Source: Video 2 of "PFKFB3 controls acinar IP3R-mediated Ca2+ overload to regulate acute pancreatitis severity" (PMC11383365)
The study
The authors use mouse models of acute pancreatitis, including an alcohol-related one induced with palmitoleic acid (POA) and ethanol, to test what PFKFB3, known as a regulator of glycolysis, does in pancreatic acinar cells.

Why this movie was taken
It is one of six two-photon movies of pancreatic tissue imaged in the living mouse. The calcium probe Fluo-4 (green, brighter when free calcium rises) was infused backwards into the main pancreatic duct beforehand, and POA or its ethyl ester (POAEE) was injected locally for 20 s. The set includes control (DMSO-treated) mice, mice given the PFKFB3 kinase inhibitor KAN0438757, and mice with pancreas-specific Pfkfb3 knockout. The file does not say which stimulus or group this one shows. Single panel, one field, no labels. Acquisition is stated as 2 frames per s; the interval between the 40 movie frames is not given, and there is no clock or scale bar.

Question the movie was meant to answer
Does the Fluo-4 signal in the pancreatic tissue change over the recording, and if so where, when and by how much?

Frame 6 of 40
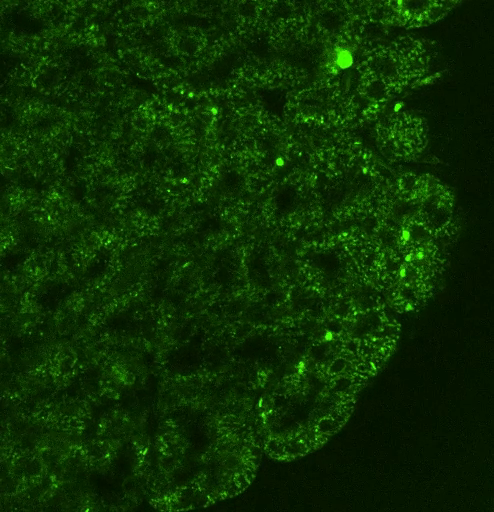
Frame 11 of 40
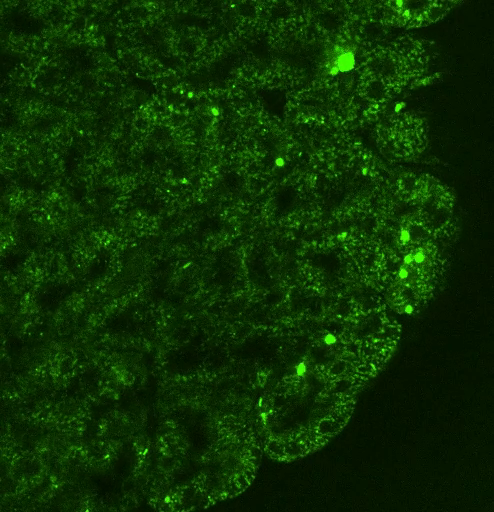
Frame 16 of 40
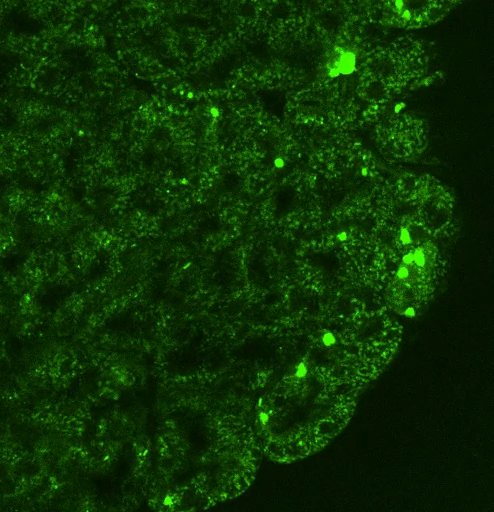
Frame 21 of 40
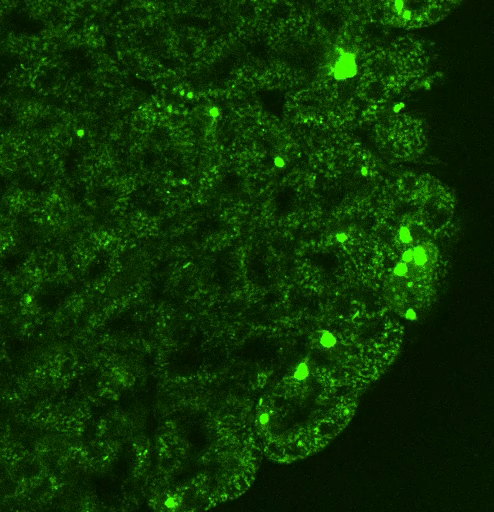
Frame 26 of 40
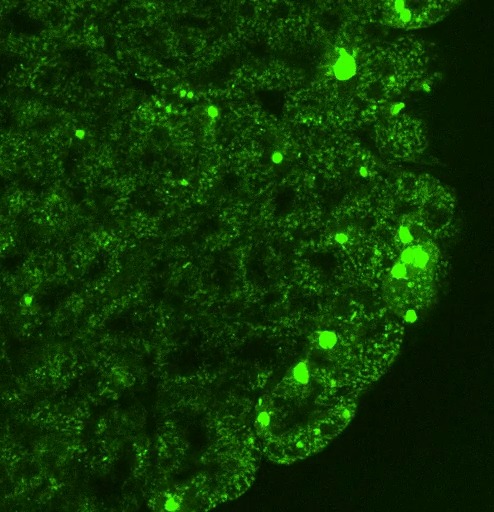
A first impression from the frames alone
Compact bodies come before the diffuse cell-wide rise at each hazy site. Seen: foci appear in the edge acinus within frames 2-6 and haze follows at about frames 9-11. In the large lower acinus, bodies are clear by frames 4-9 and haze by about frames 15-26. At the lower margin, a spot is visible by frame 11 and haze by about frame 26. Several interior foci persist without clear haze. Inference: local bodies may be the first lesion and the cell-wide calcium rise or dye release a later stage that only some sites reach. A simple model in which global calcium overload comes first and causes the vacuoles would predict the opposite order. A weak early cytosolic rise could be missed at this display gain, and scatter from growing bodies adds some apparent haze.

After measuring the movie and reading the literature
Bright spots in pancreas cells often precede haze
In this film of living mouse pancreas, a small bright spot grew before the surrounding cell turned hazy at 4 of 8 sites measured, but not clearly at the other four, and the spots were already growing before the time the paper marks with its stimulation arrow.

Do compact bright bodies come before the diffuse brightening of the cells that hold them? At 4 of 8 sites in this movie, yes. In the edge cell bodies rise by frames 4-5 and the dark nucleus at 7-11. In the upper part of the large lower acinus the figures are 4 and 12-14; at the lower margin 8-10 and 12-19. At the fourth site the body was already bright at frame 1. At the other four, haze led once and three were tied or mixed. A more sensitive rule finds some cytoplasm rising at frame 10, before or with its bodies. So 'each hazy site' is wrong; 'first-hit cells, often' is fair. Sites were chosen by eye.

In the edge cell the haze is more than scatter: tissue gained 30 grey levels where bath at the same distance gained 6. In the lower acinus that control was inconclusive. Interior foci seem to lack haze partly because they are small: equal-sized bodies have equal halos.

In Video 5 bodies led at 2 of 2 pairs, with one hazy neighbour lacking a measured body. In Video 1 they led at 3 of 4, though some are merging granular patches. Video 4 was viewed only; one patch there has no compact body first. In all, 9 of 14 measured pairs. The two knockout movies show no bodies, but one field looks like fat and the other appears coarser in scale, so they are weak controls.

The paper's Figure 5E identifies this movie, by image match, as inhibitor-treated and POA-stimulated, 0-80 s, hence 2 s per frame by inference. It plots mean fluorescence and, in the passages read, does not describe the bodies. Its arrow stands at 20 s. By frame 10 bright pixels had already gone from 270 to 802, and they also rose before the arrow in Videos 1, 4 and 5. The arrow is undefined and injection lasted 20 s, so exposure may have begun earlier.

The cause is untested. Cumulative local brightening under repeated multiphoton scanning is documented (PMC4208781), and most later bodies began at already bright spots, although 6 of 24 did not. Vacuole rupture followed by cytosolic fluorescence is known in isolated acinar cells (PMC6023832); here bodies keep enlarging. One saturating channel cannot separate calcium from released or entering dye. The missing test is scanning without fatty acid at the same zoom and power. What remains new is a timing relation in vivo, seen at half the sites.

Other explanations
1. Scatter or out-of-focus light from bodies explains the haze. For: area-matched halos are equal; in the lower acinus the control fails; at two sites bath gains are close to tissue. Against: edge body +30 against +6; large top body with little haze. About 20% as whole explanation outside the edge cell, 10% at it.
2. Global calcium overload first, bodies second. For: 1 haze-first and 3 unresolved of 8 sites; 4-SD cytoplasm onsets at frame 10; one hazy neighbour in Video 5 with no body measured. Against: 4 of 8 sites, 2 of 2 pairs in Video 5, 3 of 4 in Video 1. About 20%; a rise under 15% or before frame 1 cannot be excluded.
3. Vacuole rupture emptying dye into the cytosol. For: order; known event (PMC6023832). Against: bodies keep enlarging; saturation would hide partial loss. About 10%.
4. Dye entry or redistribution through failing membranes. For: edge nucleus fills to cytoplasm level (154 and 135). Against: in Video 5 a nucleus in or beside the hazy acinus lags (28/33/38) behind cytoplasm (15/16/19), a check. About 25% in some cells; untestable here.
5. Compact spots are merely easier to see. The same fractional rule was used for both, and bodies starting bright would if anything register late; but noise differs between the two measures. About 10%.
Rivals overlap; figures are not meant to sum to one.

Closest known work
Nearest opened: PMC6023832 (passages). Same: focal vacuole first, then cell-wide fluorescence, in acinar cells. Differs: isolated cells and small sections, bile acid or CCK, extracellular dyes, vacuole content released; here bodies enlarge, in vivo, with Fluo-4 and fatty acid.
PMC4208781 (opened, passages). Same: cumulative, local, heterogeneous fluorescence growth under repeated multiphoton scanning, in vivo too. Differs: label-free, brain and other tissue, no cell-wide phase.
Not opened: PMC4303308 (calcium rise and influx with endocytic vacuole formation); PMC4156068 and PMC4112447 (POA/POAEE calcium overload and necrosis); PMC6203801 (intravital calcium imaging in secretory glands).
Left as new: only the in vivo timing of spots against haze under this protocol, at 4 of 8 sites. Five searches made.

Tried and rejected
The rule 'bodies before haze at each hazy site': 4 of 8 only. Scatter as sole cause at the edge body: rejected by the bath control; the same control was inconclusive in the lower acinus. Splice, gain step or drift. Simple rupture: bodies do not shrink. Haze as an all-or-none property of some sites: weakened by area-matched halos. 4-SD onsets judged over-sensitive, yet reported because they go against. Knockout movies as negative controls: not like-for-like. Changed since the first version: site (279,398) is now counted, bright-pixel frame numbers are corrected (802 at frame 10, 903 at frame 11), and failed scatter controls are stated.

